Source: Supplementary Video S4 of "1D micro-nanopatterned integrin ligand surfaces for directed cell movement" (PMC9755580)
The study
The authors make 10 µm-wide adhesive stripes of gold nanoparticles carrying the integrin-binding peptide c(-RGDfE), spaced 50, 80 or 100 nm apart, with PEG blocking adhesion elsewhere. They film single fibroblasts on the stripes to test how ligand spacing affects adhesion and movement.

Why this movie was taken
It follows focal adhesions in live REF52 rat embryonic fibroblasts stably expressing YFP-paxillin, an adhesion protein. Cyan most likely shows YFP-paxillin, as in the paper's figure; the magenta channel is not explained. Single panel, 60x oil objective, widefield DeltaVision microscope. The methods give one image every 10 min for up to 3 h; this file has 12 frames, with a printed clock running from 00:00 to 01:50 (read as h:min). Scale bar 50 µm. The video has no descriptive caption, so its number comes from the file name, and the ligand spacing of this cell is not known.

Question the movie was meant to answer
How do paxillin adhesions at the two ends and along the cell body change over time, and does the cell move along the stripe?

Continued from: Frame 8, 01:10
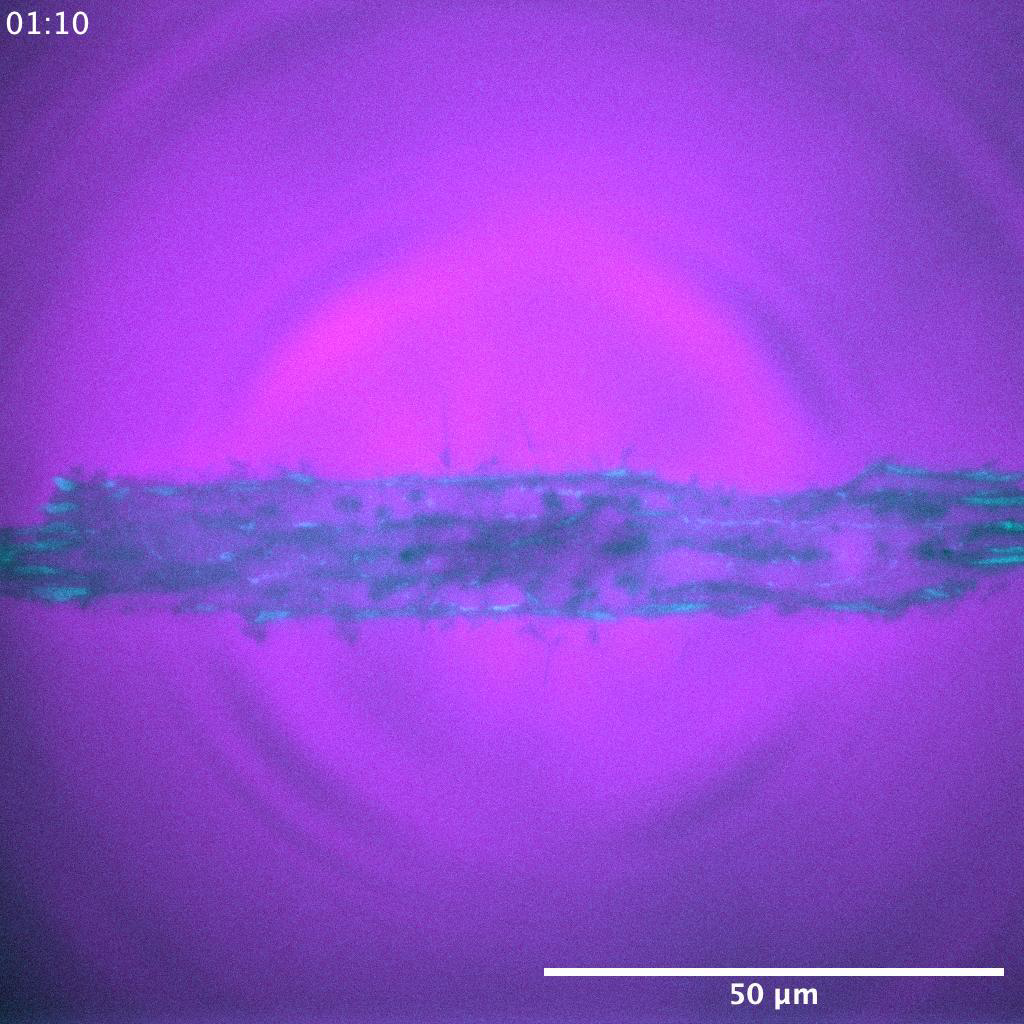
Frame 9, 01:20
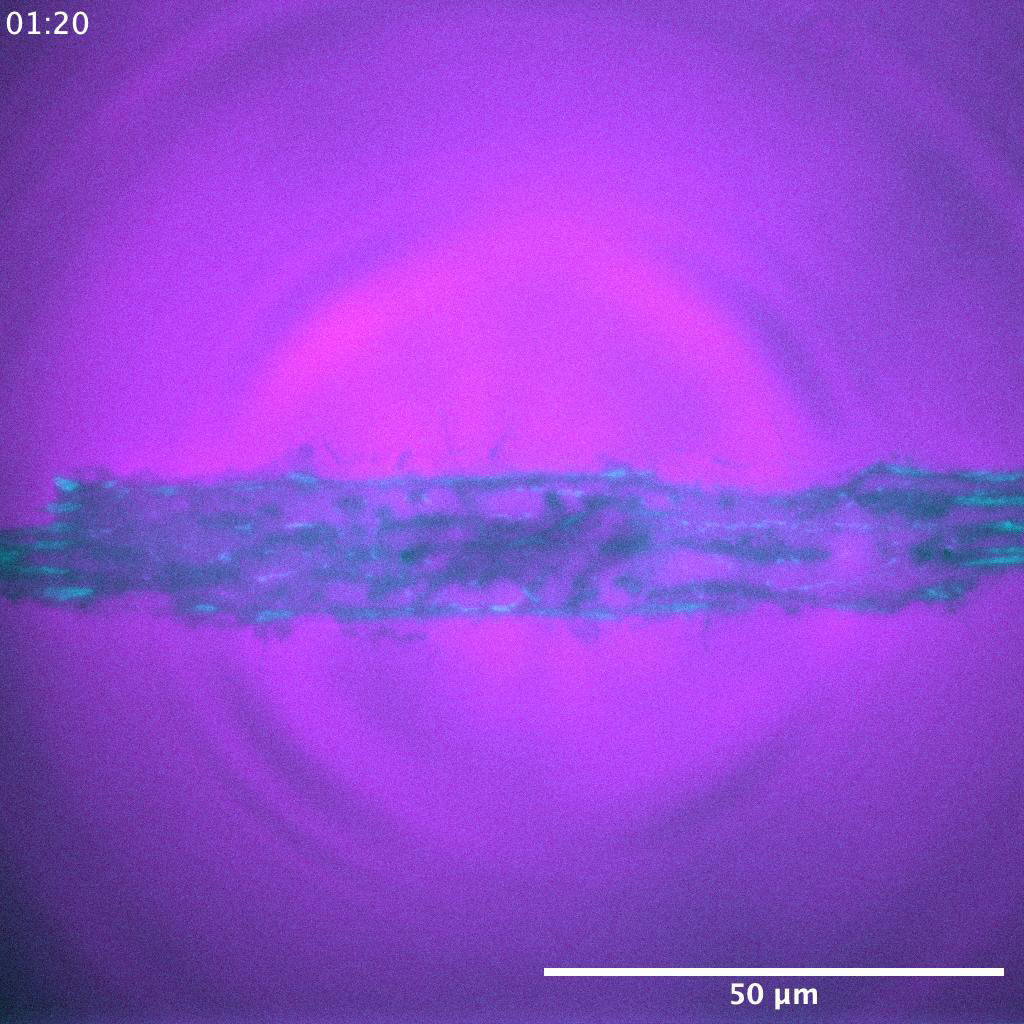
The fibroblast restores one marginal contact while still testing the ground beside it. On the lower margin toward the left end, a YFP-paxillin adhesion that had faded over the last two frames is distinct again at the same place, and membrane now extends slightly beyond it. Probably integrins there stayed engaged or re-engaged and recruited paxillin again. The two stubby flaps nearby have changed into a low bump and a broader ragged fringe, still without clear paxillin, while the fine threads above the mid-body are a different set.

At the left end, the upper two plaques reach about another half micrometre inward with little outer-tip shift, favouring growth. The lowest plaque also lies half a micrometre further inward, but its outer end has followed, so it continues to slide or treadmill as a whole. At the right end, inner tips extend by half to one micrometre.

Toward the right, the long adhesions on the lower margin have dimmed in place, the outermost most strongly, so remodelling is local and runs both ways. The main anchors hold, with no net migration.

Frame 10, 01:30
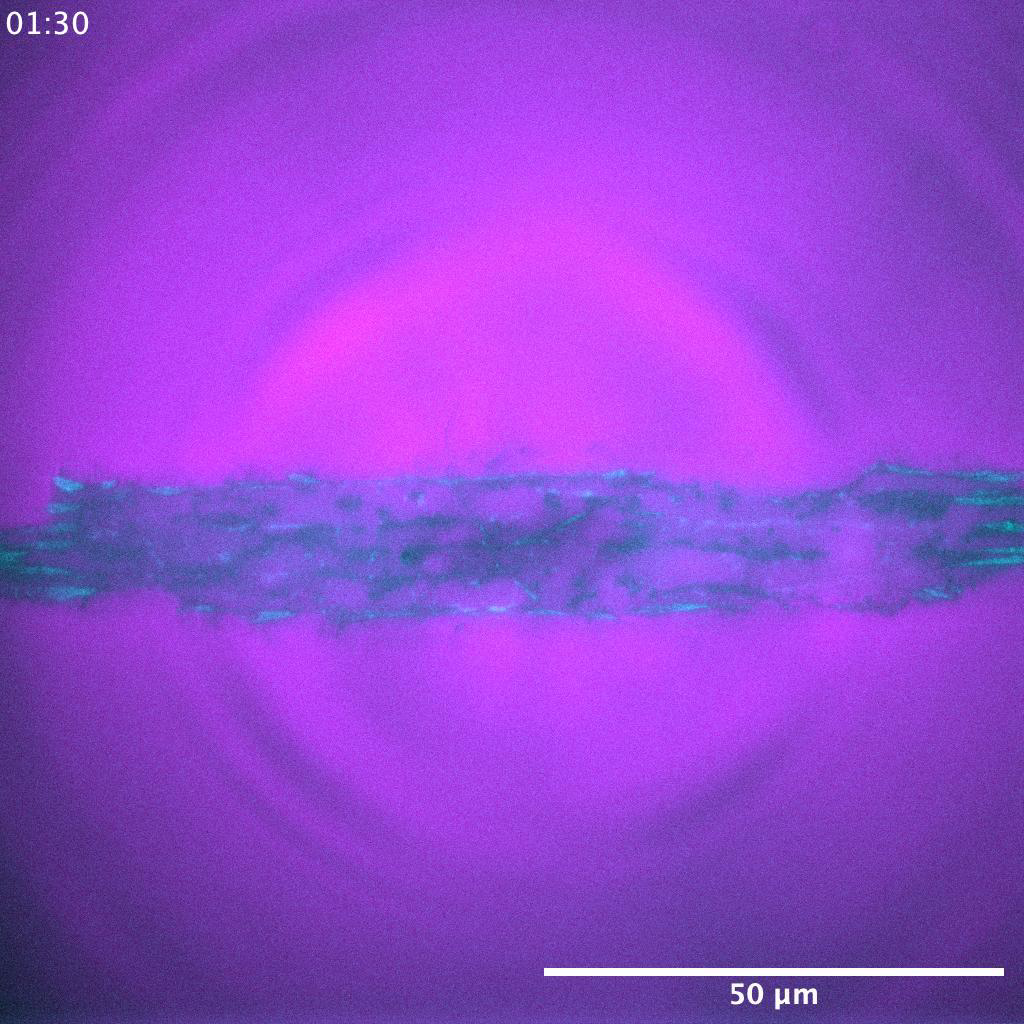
The fibroblast withdraws most of its unanchored side membrane again while its adhesions stay put. The broad ragged fringe below has shrunk to short stubs, and most fine threads above the mid-body have gone, fitting another round of actin-driven probing without lasting grip.

The smaller contacts keep changing. The lower-left marginal adhesion that had just recovered is fainter without moving, so that gain was short-lived, whereas an upper-margin contact near the left end looks clearer. Beneath the body, an oblique streak near the centre that has been there since the opening brightens again, probably through local exchange of paxillin. On the lower margin toward the right, two dimmed adhesions part company: the one nearer mid-body partly recovers, while the long one nearer the right end has almost lost its YFP-paxillin. The membrane edge there has not retracted, so this looks like adhesion disassembly without release of the cell margin.

The end plaques show no inward extension beyond flicker, suggesting their slow shift has paused. The right-hand peaked flap keeps its paxillin-lined edge, and the cell still does not migrate.

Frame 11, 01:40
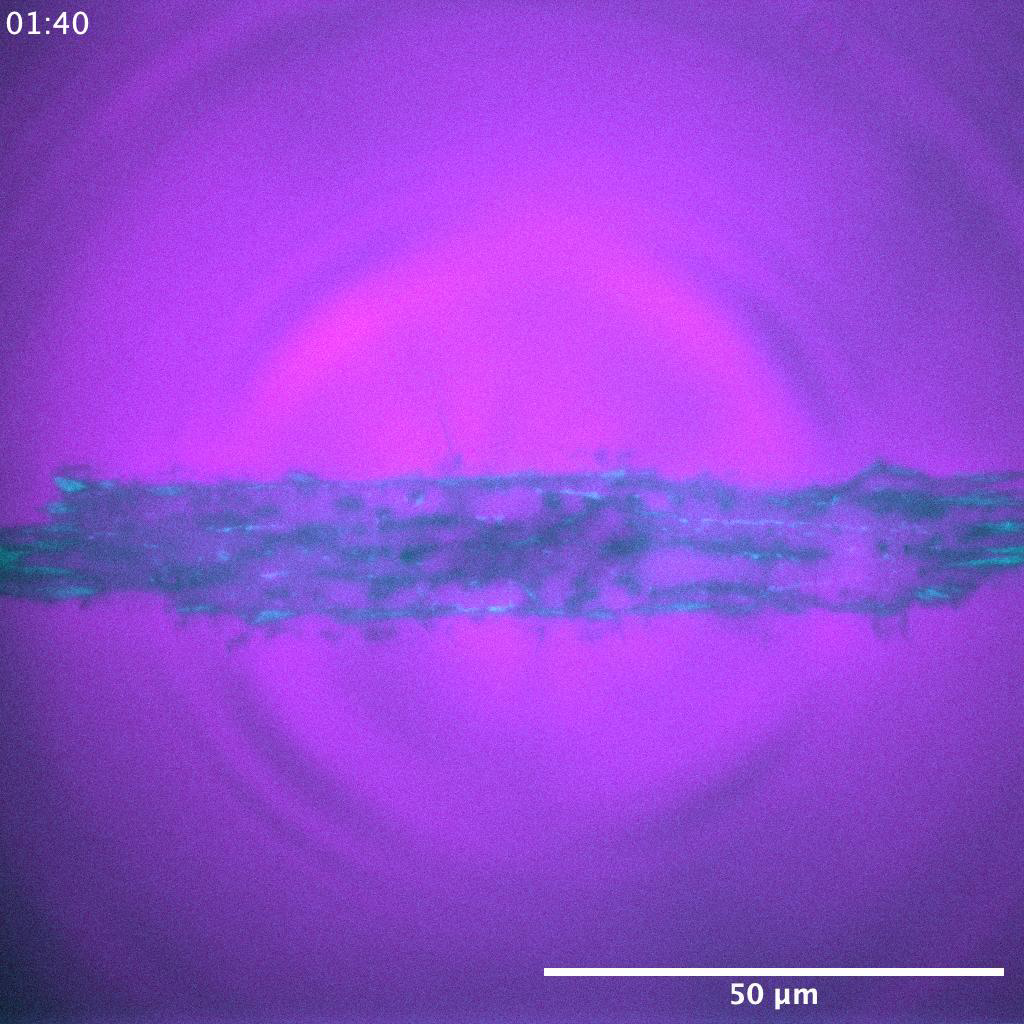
The fibroblast shifts its paxillin among contacts while keeping its hold. Beneath the right half of the body, a faint row of YFP-paxillin dots has sharpened into a broken line about 15–20 µm long, parallel to the stripe, and new dots appear beside it. Probably small integrin clusters are recruiting paxillin beneath axial actin bundles. The oblique central streak that had brightened is dim again, so that brightening was brief, although the streak itself has lasted since the opening.

At the right end, the uppermost plaques and the paxillin lining the peaked flap are dimmer, and the edge beside the flap dips inward by about a micrometre, yet the flap stays extended. The lower plaques at the same end keep their signal, so this is probably local paxillin loss along the upper side rather than a focus change alone. At the left end, the lowest plaque has also dimmed.

Side probing resumes: a fine thread rises roughly 6–8 µm above the mid-body, and short spikes and fringes emerge below, without clear paxillin plaques. Both ends remain anchored, with no net migration in view.

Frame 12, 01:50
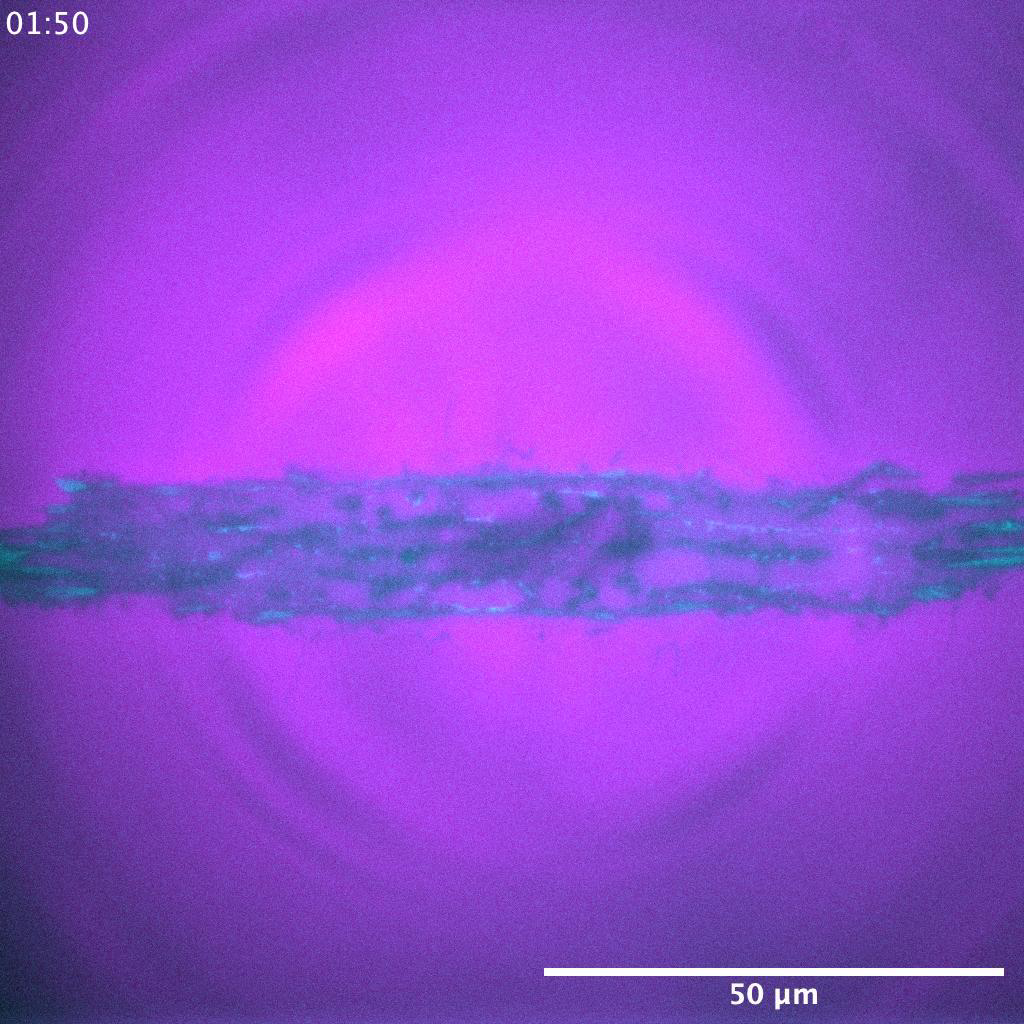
The fibroblast ends the movie still held at both ends, drawing in most of the unanchored fringe below while probing again above. The ragged lower fringe toward the left end has shrunk to small remnants, while short spikes and a faint thread rise above the mid-body, without clear YFP-paxillin plaques. At the right, the peaked flap stays extended, but paxillin along its edge and on the upper margin beyond has faded almost to background, and the membrane between has dipped inward by about another 1.5 µm, probably because contractility bows a free edge that has lost its anchorage.

The inner tips of the end plaques have moved little in this interval. The four original left plaques now carry well under half their early paxillin signal, while the newer corner plaque remains bright. Strong plaques elsewhere have not dimmed in this way, so bleaching alone does not explain the loss. Beneath the body, the broken paxillin line partly persists, while some dots beyond it fade.

Over 110 minutes the cell replaces and reshapes much of its grip without visible net migration. Opposing pull at two held ends is a likely reason, but the true tips lie outside view and the unknown ligand spacing prevents attributing this behaviour to it.

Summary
This fibroblast holds an RGD stripe through integrin adhesions at both ends and along its margins, probably tensioned against each other by actomyosin. From 00:00 to 01:50 the body does not move, yet YFP-paxillin shows that much of the grip is rebuilt. Inner tips of plaques at both ends shift toward the body, most by about 2–5 µm and mostly by 01:20. The lowest left plaque moves about 4 µm at both its inner and outer ends, so it slides or treadmills; newer plaques mainly lengthen inward.

At the upper left, a new plaque is first visible at 00:10, the membrane shoulder jumps about 6 µm along the stripe by 00:40, and a second new plaque forms at its corner. Most of this ground is kept. Meanwhile the four original left plaques lose more than half their paxillin signal, and several lower-margin adhesions toward the right fade. The right-hand peaked flap carries paxillin at the start, loses it by 00:20–00:30, regains it from 00:40 and loses most of it again by 01:50. Unanchored side protrusions repeatedly extend and collapse.

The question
The movie answers this partly. The ends stay anchored but are not static: inner tips converge from both sides while a lower marginal adhesion near the left end stays fixed, which argues against image drift. Many marginal adhesions hold position, but some fade in place. Contacts beneath the body do not only turn over: several dots under the left half glide about 2–4 µm toward the left end, and some near the right end move inward by up to about 4–5 µm, while others near the centre stay put. The body's close-contact landmarks match between 00:00 and 01:50 to about 0.3 µm or better, so there is no visible net migration; in another movie from this study, cells visibly release and extend their ends within tens of minutes. The true ends lie outside view, so advance or release there cannot be excluded. Ten-minute sampling limits turnover measurements, and the unknown spacing prevents linking this behaviour to ligand density.

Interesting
First, plaques at both ends shift inward by a few micrometres over about 80 minutes. Balanced contractility could drive growth, treadmilling or sliding. In other fibroblasts, integrin mutants with impaired paxillin binding slide inward as actin flows back [PMC8007706], so a weakening link is one possibility. I am sure of the shift, less sure of its cause. Faster TIRF imaging with actin labelling, photobleached marks and mild myosin inhibition could separate these.

Second, new left plaques strengthen from 00:10 onward as the original plaques and the older shoulder adhesion fade, while the right-end lower plaques strengthen, so bleaching alone does not explain the loss. The cell may hand load to newer contacts. I am fairly sure of the sequence, but handover is a guess. Traction microscopy with a vinculin tension sensor could test it, using a compliant version of the substrate.

Third, the right flap loses, regains and again loses paxillin at nearly the same place, and its neighbouring edge dips inward, fills and dips again in step. A local ligand patch or persistent cortical structure could favour that site, with adhesion deciding whether the edge holds. I am fairly sure of the recurrence, unsure of the reason. Mapping the nanoparticles afterward and filming with a membrane marker and focus control would help.

